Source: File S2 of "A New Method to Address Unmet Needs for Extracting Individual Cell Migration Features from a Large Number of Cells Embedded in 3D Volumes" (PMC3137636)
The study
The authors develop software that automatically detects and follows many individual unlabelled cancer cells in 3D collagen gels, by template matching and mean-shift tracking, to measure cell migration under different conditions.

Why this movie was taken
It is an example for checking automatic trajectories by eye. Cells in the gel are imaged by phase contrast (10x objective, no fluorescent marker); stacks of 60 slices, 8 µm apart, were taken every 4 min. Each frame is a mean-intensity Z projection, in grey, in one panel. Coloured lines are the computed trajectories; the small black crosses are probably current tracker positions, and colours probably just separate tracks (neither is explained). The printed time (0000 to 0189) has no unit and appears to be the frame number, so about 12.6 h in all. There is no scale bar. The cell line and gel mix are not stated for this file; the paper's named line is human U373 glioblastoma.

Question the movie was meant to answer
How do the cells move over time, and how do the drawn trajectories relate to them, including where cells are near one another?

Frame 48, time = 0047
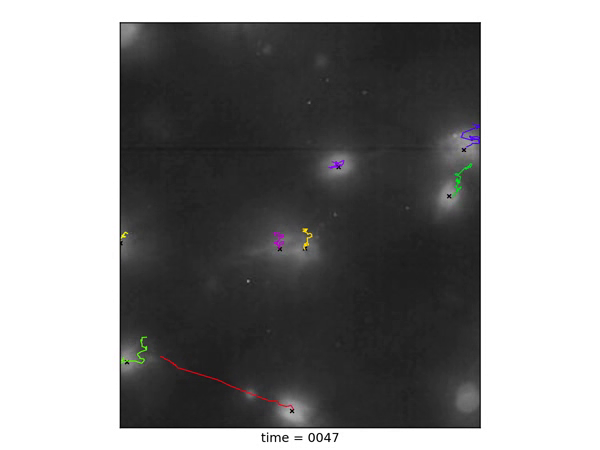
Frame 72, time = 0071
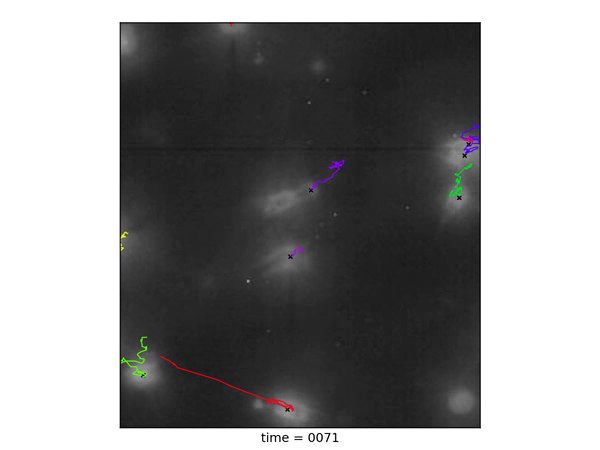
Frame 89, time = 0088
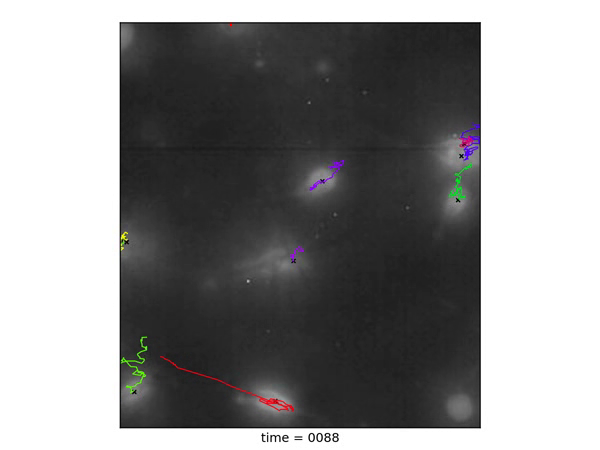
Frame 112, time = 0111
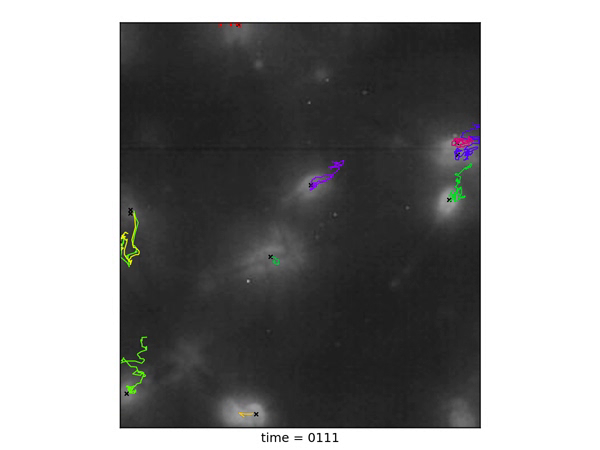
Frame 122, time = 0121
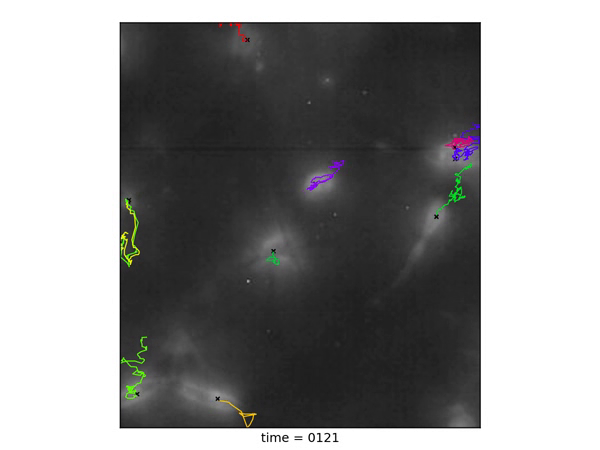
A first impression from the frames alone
A single cell shuttles out and back along one fixed axis, with almost no net gain. Seen: the compact cell elongates toward the lower left (0051-0059), moves its bulk forward (0063-0071), retreats along the same line and is compact by 0088. It re-advances after 0096 and rounds again by 0121-0125. Known: cells in fibrous matrix can oscillate when front and rear adhesions compete, and can reuse channels or aligned fibres. Inference: two swings along one axis over about 5 h look like reversible polarity on a fixed track rather than a random walk. The trajectory understates this because the marker stays near the rear end.

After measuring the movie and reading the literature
Brain cancer cell steps out, returns, twice
In a collagen and hyaluronic acid gel, one glioblastoma cell twice moved out to its lower left and came back over about five hours, but its surroundings were drifting and the two outward trips did not follow quite the same line.

What could not be tested comes first: depth, fibres, adhesion and force are not in this movie, so the cause of the motion is open, and everything below concerns one cell.

The shuttling itself is real. A compact, unlabelled cell of about 19 µm sits near the centre. From frame 47 it sends a long thin extension to the lower left, moves its body about 43 µm along it by frame 71, and returns 34 µm by frame 93. It goes out again by 18 µm to frame 119 and comes back 19 µm in seven frames. These distances come from segmenting the cell with the drawn overlay masked; the peak of the first swing is partly clipped to exclude a neighbour. Both ends move, so this is displacement of the body and not only a change of shape. The drawn marker does understate the first swing, lying about 18 µm behind the bulk at frames 62-80.

Two parts of the description weaken. First, the surroundings drift. Two passive-looking bodies move down by 11-15 µm over frames 52-126, and the median of 12 other tracked cells by about 10 µm. The near-zero net gain (about 1 µm) is true on the screen; relative to the surroundings the cell ends 11-14 µm up. Second, the axis is preferred but not fixed. Raw motion is 98% along one line; after drift correction three of four legs lie at 33-40 degrees and the second outward leg at 11 (23 by the other estimate), with linearity 0.88. This counts against simple reuse of one channel.

File S2 is a crop of File S3 (r=0.989), which the text assigns to the gel with 18% hyaluronic acid. S3 therefore shows the same cell, later lying to the lower left, though population drift goes the same way. A screen of S3 found two narrow-axis reversals in 5 of 76 fragments and three in none; it missed this cell's own early track, so it proves no absence.

The simplest reading is an ordinary cycle of protrusion, advance, loss of hold and retraction (about 0.6). One of two returns was fast, as recoil would be; the other was no faster than its advance. The ends move mostly in phase (r=0.82 at zero lag), so no ordered front-rear competition is shown. One passive body moved partly in step with the cell (r=0.59), the other did not (0.05).

The paper draws the trajectory; I found no comment on it in the passages and two figures viewed. Oscillating motion in 3D matrices is known, for example in fibroblasts (PMC9395190). What remains is one slow example in one glioblastoma cell.

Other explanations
1. Reuse of a fixed channel or aligned fibre (the reader's idea): 0.2. For: 3 of 4 drift-corrected legs lie within ~7 degrees (33, 37, 40). Against: the second outward leg is at 11 degrees by one drift estimate and 23 by the other, the marker draws a loop, and no fibre or channel is visible. Untested without fibre imaging.

2. Gel drift or strain carrying the cell: 0.05 for the swings (passive bodies move 0-8 µm per leg against 18-43 µm, and do not reverse with the cell), but it accounts for the 'almost no net gain' and perhaps half or more of later displacement: frames 126-190 the cell moves (-14,+26) µm, the S3 median (-9,+14) µm. Against dismissing it: one of two bodies has steps correlated with the cell's (r=0.59, range 7.6 px); the other does not (r=0.05). The bodies' depths are unknown.

3. Tilting in depth: 0.07 as the main cause. A round 19 µm body whose two ends both move 20-30 µm is not simply tilting, but a z component is not excluded.

4. Random walk picked out by eye: a simulated persistent walk gave linearity of at least 0.95 with 3 reversals of at least 25 px in 0.01% of runs, but linearity alone in 23%. Weak support only: the cell was chosen by eye, the model is simple, and after drift correction this cell (linearity 0.88, third leg ~16 µm, about 23 px) would no longer meet those thresholds.

5. Tracker error: not the cause, since the swings come from segmented pixels with the overlay masked.

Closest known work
Nearest opened: PMC9395190 (eLife 2022; passages read). Same: cells in a fibrous 3D matrix with competing front and rear; non-migrating cells show oscillating contraction-extension dipoles, and nucleus-free cytoplasts move back and forth with turning points (~36 min). Differs: fibroblasts in cell-derived matrix, dipole periods of ~6-8 min, matrix deformation measured. Left as new: only a slower example (two cycles of ~3 h and ~2 h) in 1 whole glioblastoma cell.

Abstract only, not opened: PMC9090490 (T cell shape oscillations in 3D); PMC6627020 (HT1080 speed oscillations and nuclear recoil in pores); PMC2276041 (T cell directional oscillations in matrix).

From memory, untested: zyxin/p130Cas work on HT1080 cells oscillating along their own tracks in collagen; the search did not return it. If correct, it would be closer.

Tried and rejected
- Bright specks as drift markers: rejected, probably fixed to the optics.
- First passive-body script failed on NaN; redone.
- S3 tracker-cross linking fragments heavily (5151 pieces) and missed this cell's early track; used only as a lower bound and for median drift (12-28 tracks per interval, errors 1-3 µm). Markers can lag the bulk, so it also understates swings.
- Automatic marker range in a check (79.8 µm) is larger than the bulk range and probably inflated by false cross hits; not used. The median lag is used because a check shows it too.
- Front-end values of 78 px are clipped; the front-rear lag test is therefore weak.
- S4 viewed for depth: this cell cannot be singled out.

